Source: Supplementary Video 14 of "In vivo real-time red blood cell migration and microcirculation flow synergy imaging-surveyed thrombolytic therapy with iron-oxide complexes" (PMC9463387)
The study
The authors induce a clot in an exposed leg vessel of anaesthetised ICR mice with ferric chloride-soaked filter paper, then use label-free capillary microscopy (CM) and laser speckle imaging to follow clotting and treatment with urokinase, alone or bound to iron-oxide nanoparticles (IPN@UK).

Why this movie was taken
It is the nominal 10 min time point after tail-vein injection of IPN@UK (0.1 ml per 25 g), given 20–30 min after laser speckle indicated a clot. Others in this group were taken after epidermis removal and at 1, 2, 6 and 12 h. Single greyscale CM panel: 420 nm LED light, crossed polarizers, no dye; contrast comes from light absorption by red blood cells, so blood should look darker than surrounding tissue. The camera ran at 60 Hz; the playback rate of this 142-frame file is not stated. No clock or scale bar is visible in the supplied frames, and no structures are labelled. The animal is alive, so the whole field may shift.

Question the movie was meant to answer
Is there red blood cell movement in the vessels at this time point, and if so, where and how?

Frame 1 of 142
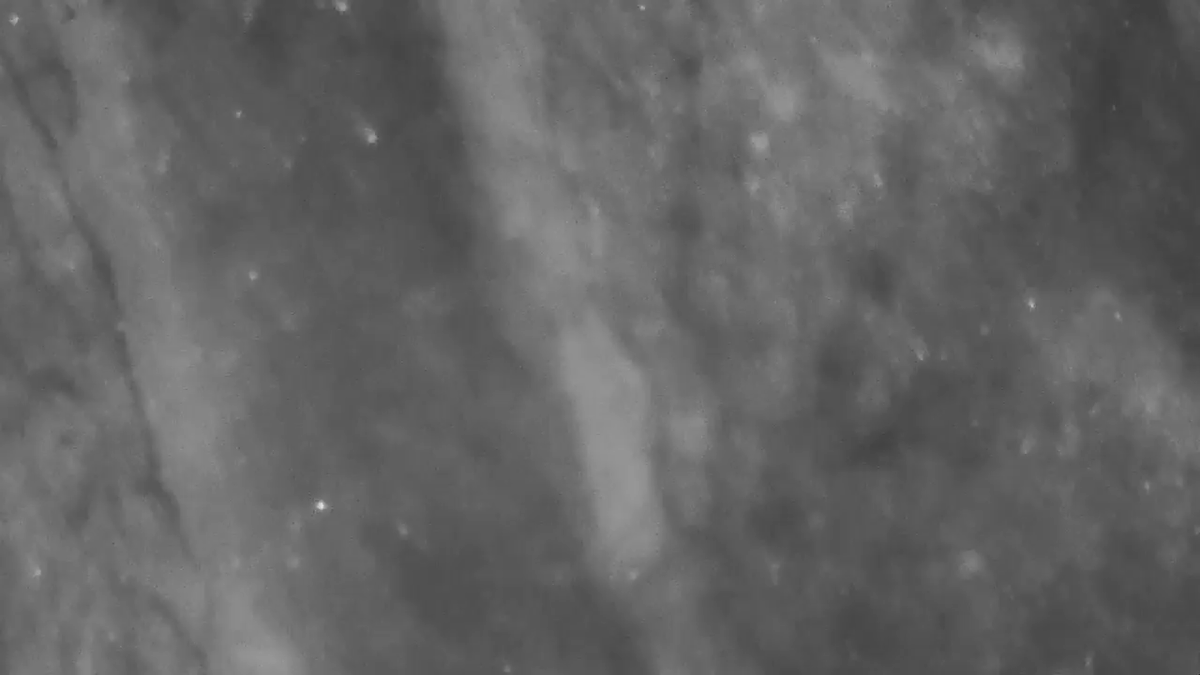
This is the microcirculation of a living mouse's leg, where vessels normally carry a continuous stream of red cells. Haemoglobin absorbs strongly at 420 nm, so blood-filled lumens should look dark. Ferric chloride injures the endothelium by oxidation and exposes the tissue beneath to blood, which activates platelets and coagulation (PMC4116643); the resulting fibrin can trap red cells and block flow. Urokinase converts plasminogen to plasmin, which cuts fibrin; the iron-oxide carrier is meant to improve that treatment. About 10 min after injection, the question is whether red cells are moving again.

The clearest candidate for a perfused vessel is a thin, dark, branching line beside the pale band at the left. Without a scale it could be a capillary, small venule or arteriole holding red cells. The broad zones flanking the central pale band are only moderately dark: about two thirds as bright as the band. Large blood-filled vessels in this study's untreated and clotting movies are less than half as bright as their surroundings, so muscle, whose myoglobin also absorbs here, or deeper tissue is more likely, though a deep vessel is possible. The central band has a brighter, fairly sharply bounded segment. It contains little absorbing haemoglobin at its surface, so it may be connective tissue, nerve, vessel wall or a lumen poor in red cells; a pale platelet-fibrin clot is possible but unproven. Dark contrast shows where blood may be, not whether it flows, so one frame cannot separate moving from stalled red cells.

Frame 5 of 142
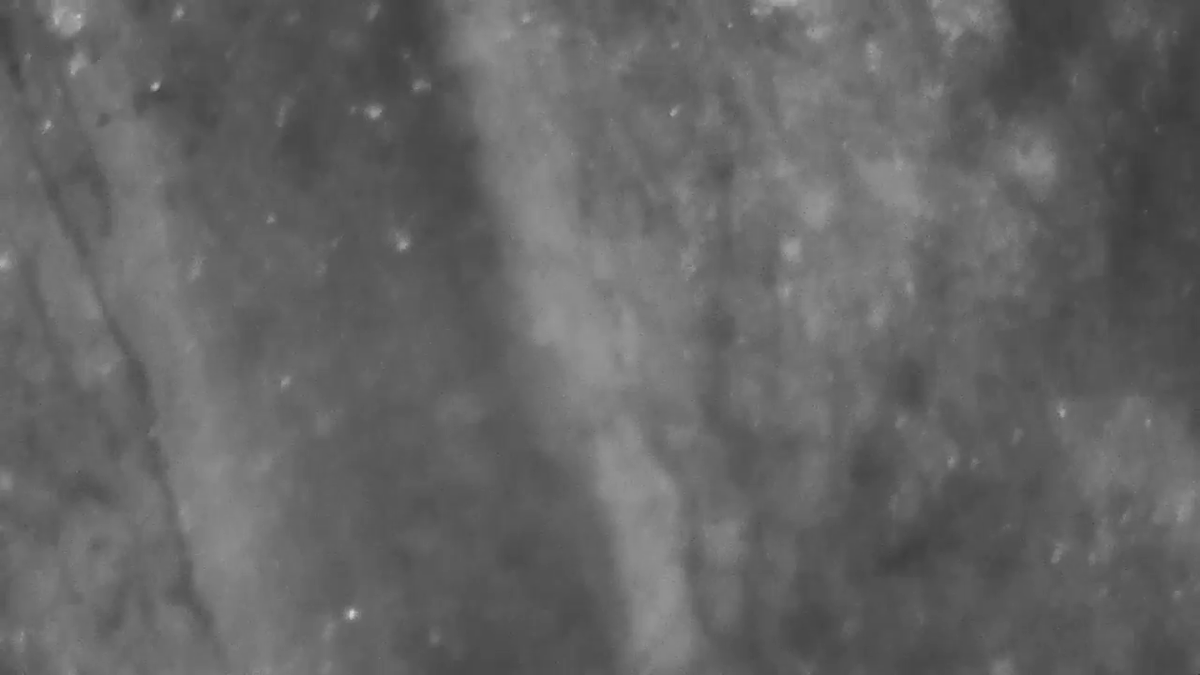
The leg tissue moves as one piece here, and no separate red cell flow can be made out. The thin dark candidate vessel, the pale bands and the scattered bright points all shift along the bands' length by nearly the same distance, keeping their spacing. The movement is abrupt: most of it falls within a single frame, smearing detail while the tissue travels, which then sharpens as the tissue almost comes to rest. A breath or muscle twitch tugging on the exposed leg is a likely cause, though a nudge to the mouse or stage would look the same. A pulse of blood would be expected to change a vessel's width or contents rather than carry all its surroundings along.

The bright segment of the central band travels with its neighbours, so it is anchored in the tissue; this fits connective tissue, vessel wall or fixed clot equally well. Its lower end is carried out of the field, so its full length can no longer be judged. The thin vessel shows no moving gaps or cell clumps, but a uniformly packed red cell column could flow without showing any. Reperfusion therefore remains undecided.

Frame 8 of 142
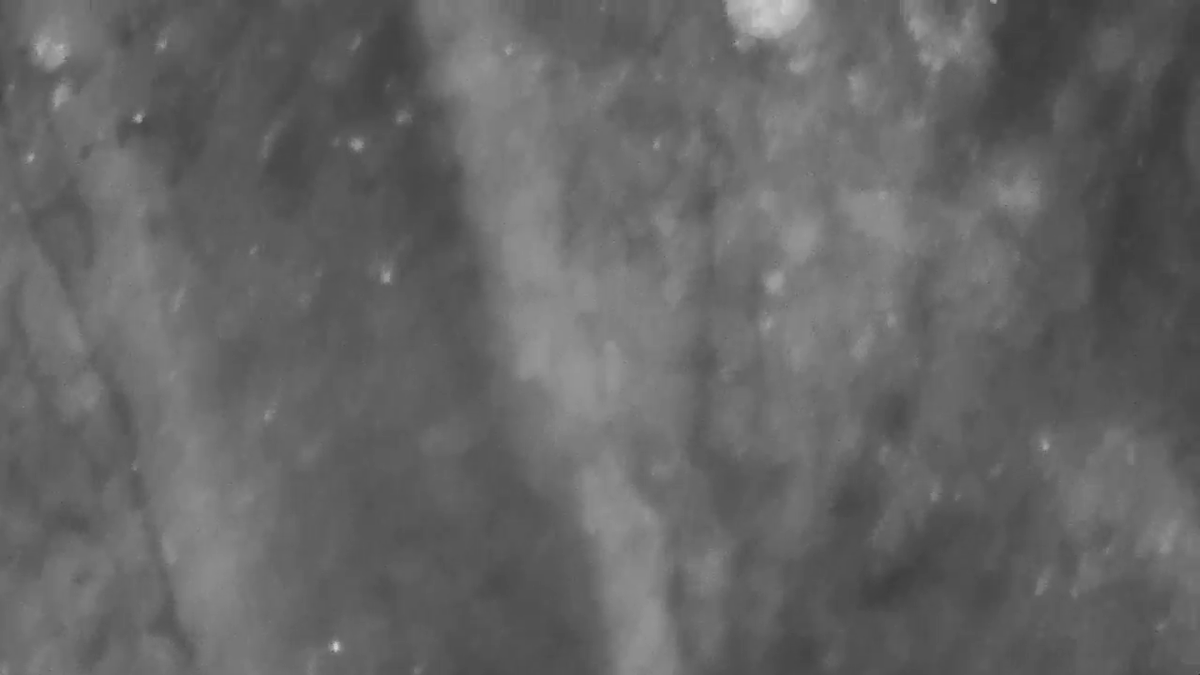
The leg is moving again after nearly coming to rest, and tissue motion still hides any red cell flow. The candidate vessel, both pale bands and the bright points shift together by almost the same amount in every frame, partly across the bands' axis. Blood confined to a lumen would move along its vessel and past its walls, so this is bodily displacement. The push continues through the whole interval and turns slightly sideways, fitting one phase of a breath or the leg settling after a twitch, though stage drift is possible. The bright rounded body at the edge of the field has been carried into view, not newly formed.

Relative to its surroundings, the thin vessel keeps its course, branching and approximate width, with no gap or cell cluster travelling inside it. The upper part of the central band's bright segment keeps its edges, but its lower end lies outside the field and these few frames are too brief, so lysis cannot be judged. Reperfusion remains unproven.

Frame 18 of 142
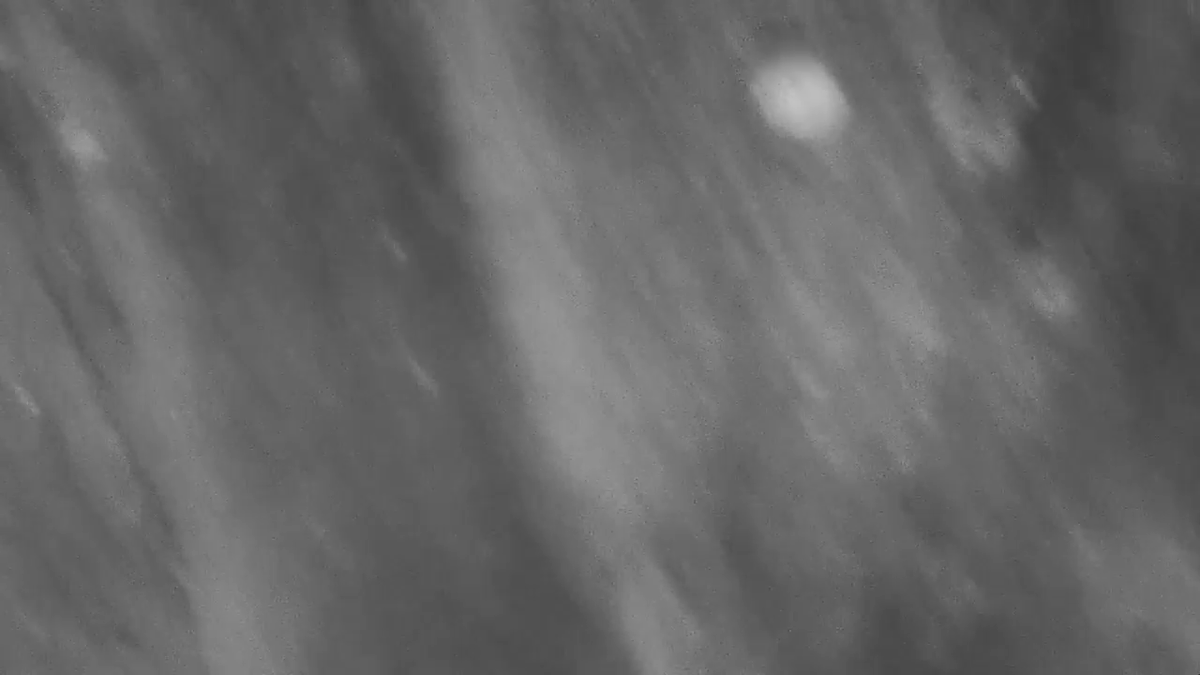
The leg settles and then jerks again, and even during the pause red cell flow cannot be made out. After a small, slowing drift, the tissue holds almost still for several frames. The thin candidate vessel then stays sharp, with the same course and width and no gap or cell clump passing along it. That is weak evidence against coarse, clumped flow there, but a densely packed column could be moving or stalled and look the same.

By the last frame the limb has lurched obliquely, carrying the bright rounded body, the scattered points and both pale bands by nearly the same distance. Such bodily displacement without visible stretching suggests a twitch or breath pulling on the whole limb, or a stage bump. The parallel streaks are tissue smeared by this movement, not red cells streaming. The central band's bright segment loses its sharp edge for the same reason, so this is not evidence of clot lysis.

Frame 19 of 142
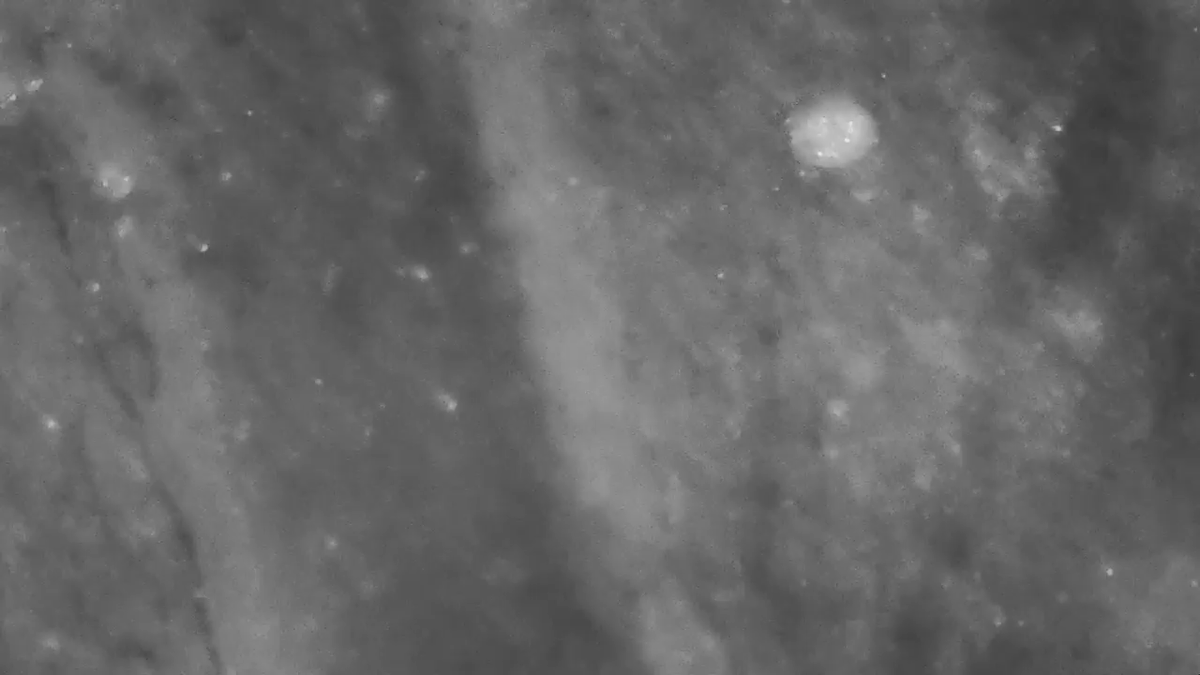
The lurch ends within this step: the leg travels about half as far again as in the previous frame, turning a little more across the bands, and slows abruptly, so tissue structure becomes readable again. The rounded body, the scattered points and both pale bands have moved by nearly equal amounts, and the parallel streaks have resolved into fixed points and patches. This supports bodily limb movement, probably a twitch or breath, rather than streaming cells.

Most of the central band's bright segment has been carried out of the field; only its upper end remains, with its edge sharp again, so lysis cannot be judged. The thin vessel again shows a continuous dark course, seeming to split around a small island of tissue and rejoin, as small vessels can. It probably still holds red cells, but one sharp frame cannot show whether they move. The rounded body keeps its size and shows fine glints; pale and far wider than the thin vessel, it is not a red cell, and may be fat or a surface droplet. Reperfusion remains undecided.

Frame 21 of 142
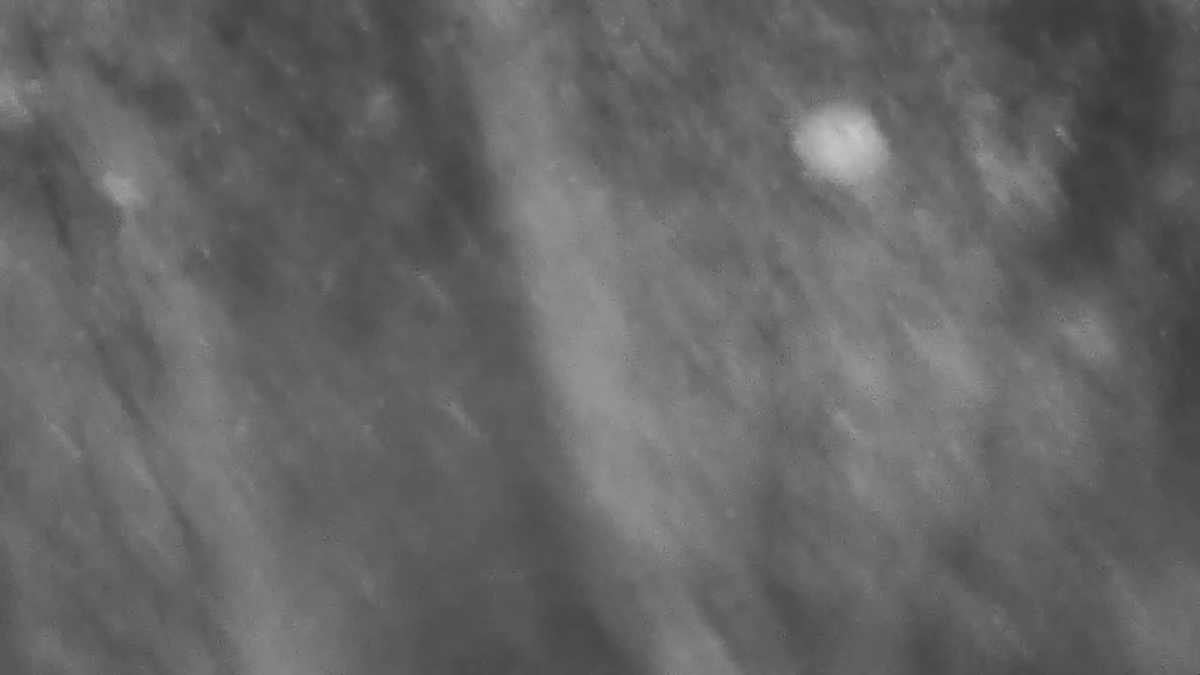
The leg almost stops and then jerks back into motion, so whole-limb movement, not red cell flow, is still what we are seeing. It drifts slightly one way, then reverses and moves obliquely. The rounded body, scattered points and both pale bands follow this together. A reversal within three frames suggests a twitch, tremor or rebound of the tethered leg. If the file keeps the 60 Hz timing, this is too quick for a whole breath, though a breath's onset or a stage knock remains possible.

During the brief pause the thin vessel keeps its dark course around the tissue island, with no gap or cell clump passing along it. In the final frame its edges spread and the island fades. Points well outside any vessel stretch into streaks at a similar angle, so this is motion blur, not perfusion or dilation. The central band's fading upper edge likewise says nothing about lysis. Reperfusion remains undecided.

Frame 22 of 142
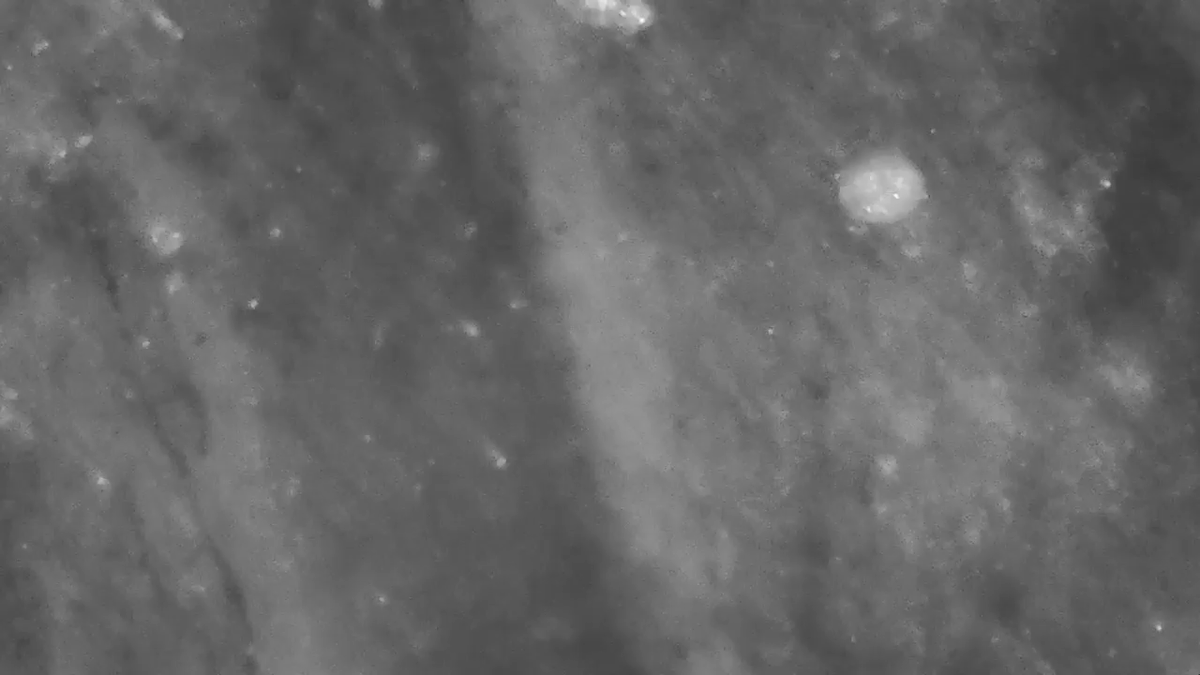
The leg finishes its oblique jerk and comes nearly to rest, so this interval again shows limb movement rather than red cell flow. The rounded body, the scattered points and both pale bands all advance by almost the same distance, across the thin vessel's course as well as along it. Several points have a bright head and a faint tail trailing back along the path, as expected if the tissue slowed sharply while the frame was being exposed. A brief twitch or tethered rebound remains likely, though a stage knock could do the same.

With the limb steadier, the thin vessel recovers its narrow dark course and tissue island, confirming that it had not dilated. Its darkness is uneven: the darker stretches probably hold more red cells or lie nearer the surface. They appear to have moved with the surrounding tissue rather than slipping along the lumen, but one blurred-to-sharp pair cannot exclude flow. Reperfusion remains undecided.

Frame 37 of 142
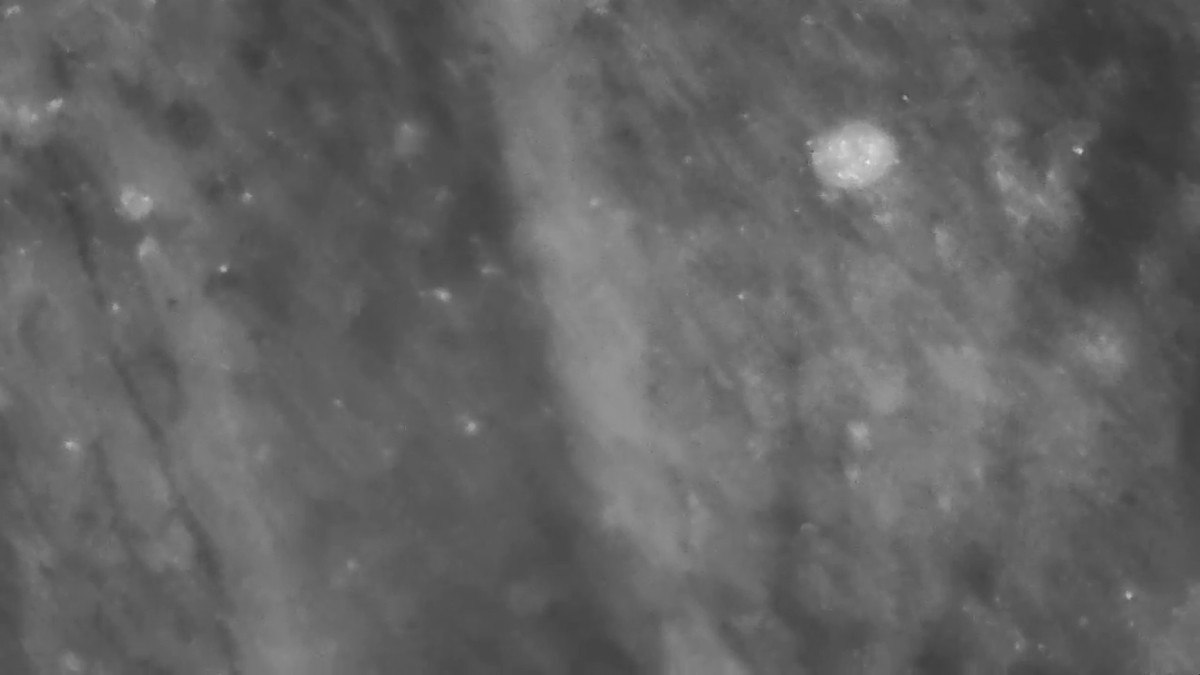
The leg now eases back in two steps, retracing rather more than half of its earlier jerk. It holds almost still, shifts obliquely, pauses, then shifts again. The rounded body, the scattered points and both pale bands travel together by nearly the same amount, so this is still whole-limb movement. A return along nearly the same line fits elastic recoil of tethered tissue after a twitch, or the opposite phase of a breath, better than steady drift, though a stage disturbance remains possible.

The longer pause gives a better view of the thin vessel, and no gap or cell clump can be seen passing along it. Its darker stretches keep their places relative to the tissue island before and after the shift. They are therefore more likely fixed differences in depth or width, or stalled red cells, than clusters being carried downstream. Uniformly packed flow could still go unseen, so reperfusion is undecided. The central band's bright segment lies almost wholly outside the field, so it offers no evidence about lysis here.

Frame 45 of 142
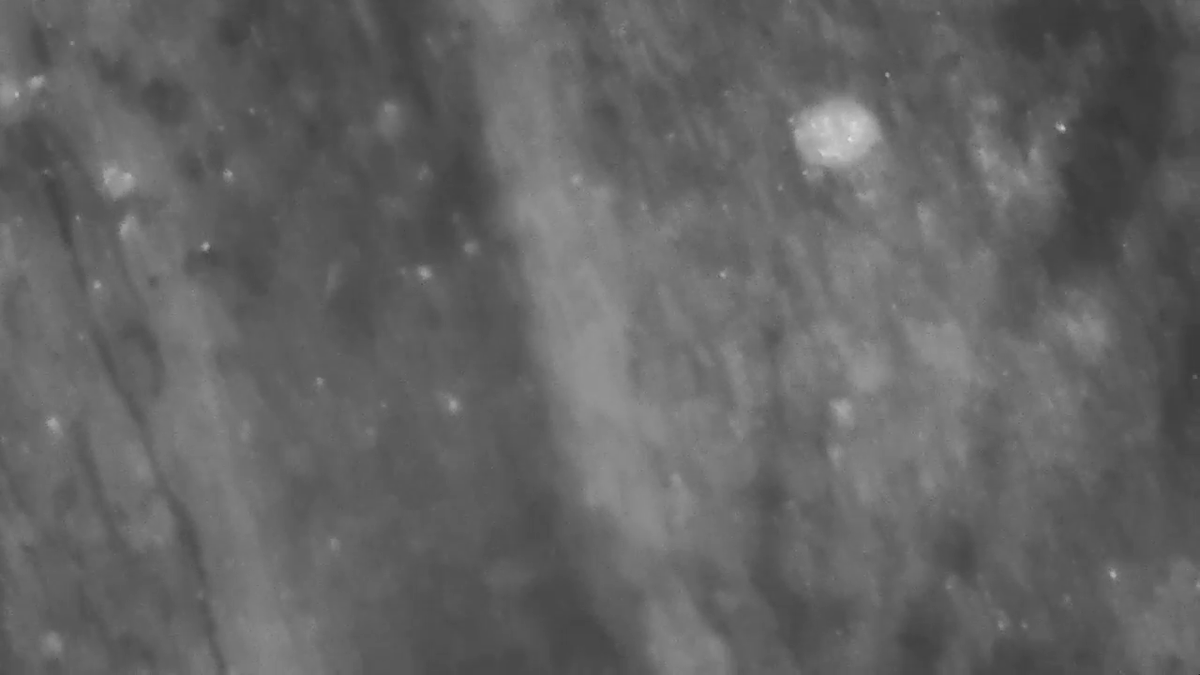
The leg shifts first across the pale bands, slips slightly back, then moves mainly along them, so limb movement still masks any red cell flow. The rounded body, scattered points and both bands share nearly the same displacement. This change of direction makes simple recoil along one line, favoured earlier, less sufficient; tremor, or breathing combined with tethered tissue, is possible, as is a stage disturbance.

In the brief pauses the thin vessel is continuous and dark, with its tissue island and a side branch both readable, so they are real anatomy that probably holds red cells. It softens during the crosswise shift, then looks darker and smoother as the leg moves along its length. This could be mistaken for red cells refilling it, but surrounding tissue is streaked in the same direction: blur along a vessel preserves its edges while averaging out its contents. The same blur could hide passing gaps or cell clumps, so these last frames are poor evidence either way. Reperfusion remains undecided. Only the upper end of the central band's bright segment is in view, too little to judge lysis.

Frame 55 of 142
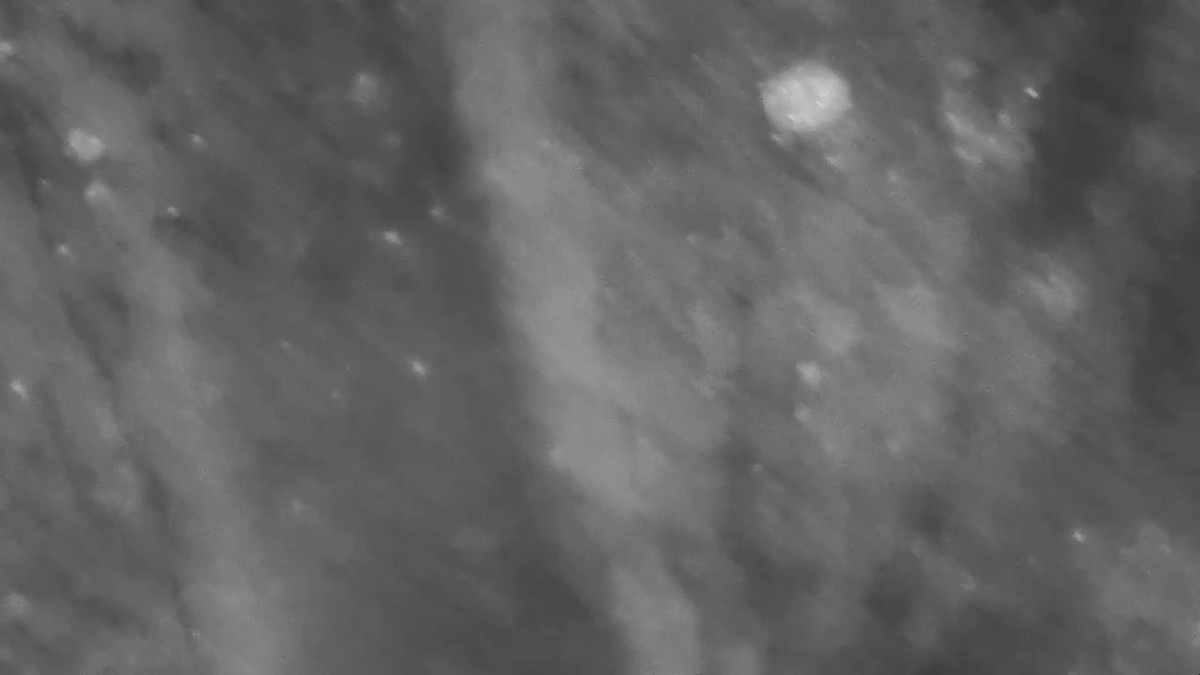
The leg almost settles, wavering slightly and creeping back, then jerks obliquely in the last frames, with no red cell flow made out. The rounded body, scattered points and both pale bands end displaced by nearly the same distance, so the limb moves as a unit. Quiet intervals broken by abrupt jerks could fit breaths tugging on the leg, but the timing seen so far is too irregular to exclude twitches or stage knocks.

During the quiet stretch, the thin vessel stays dark and continuous, with its tissue island and side branch in the same places as before, so it probably holds red cells throughout. No gap or cell clump is seen passing along it, which leaves stalled blood or uniformly packed flow. The vessel's fading in the final jerk is smear across its course, not emptying. Reperfusion remains undecided, and the central band's bright segment, mostly outside the field, cannot be judged for lysis.

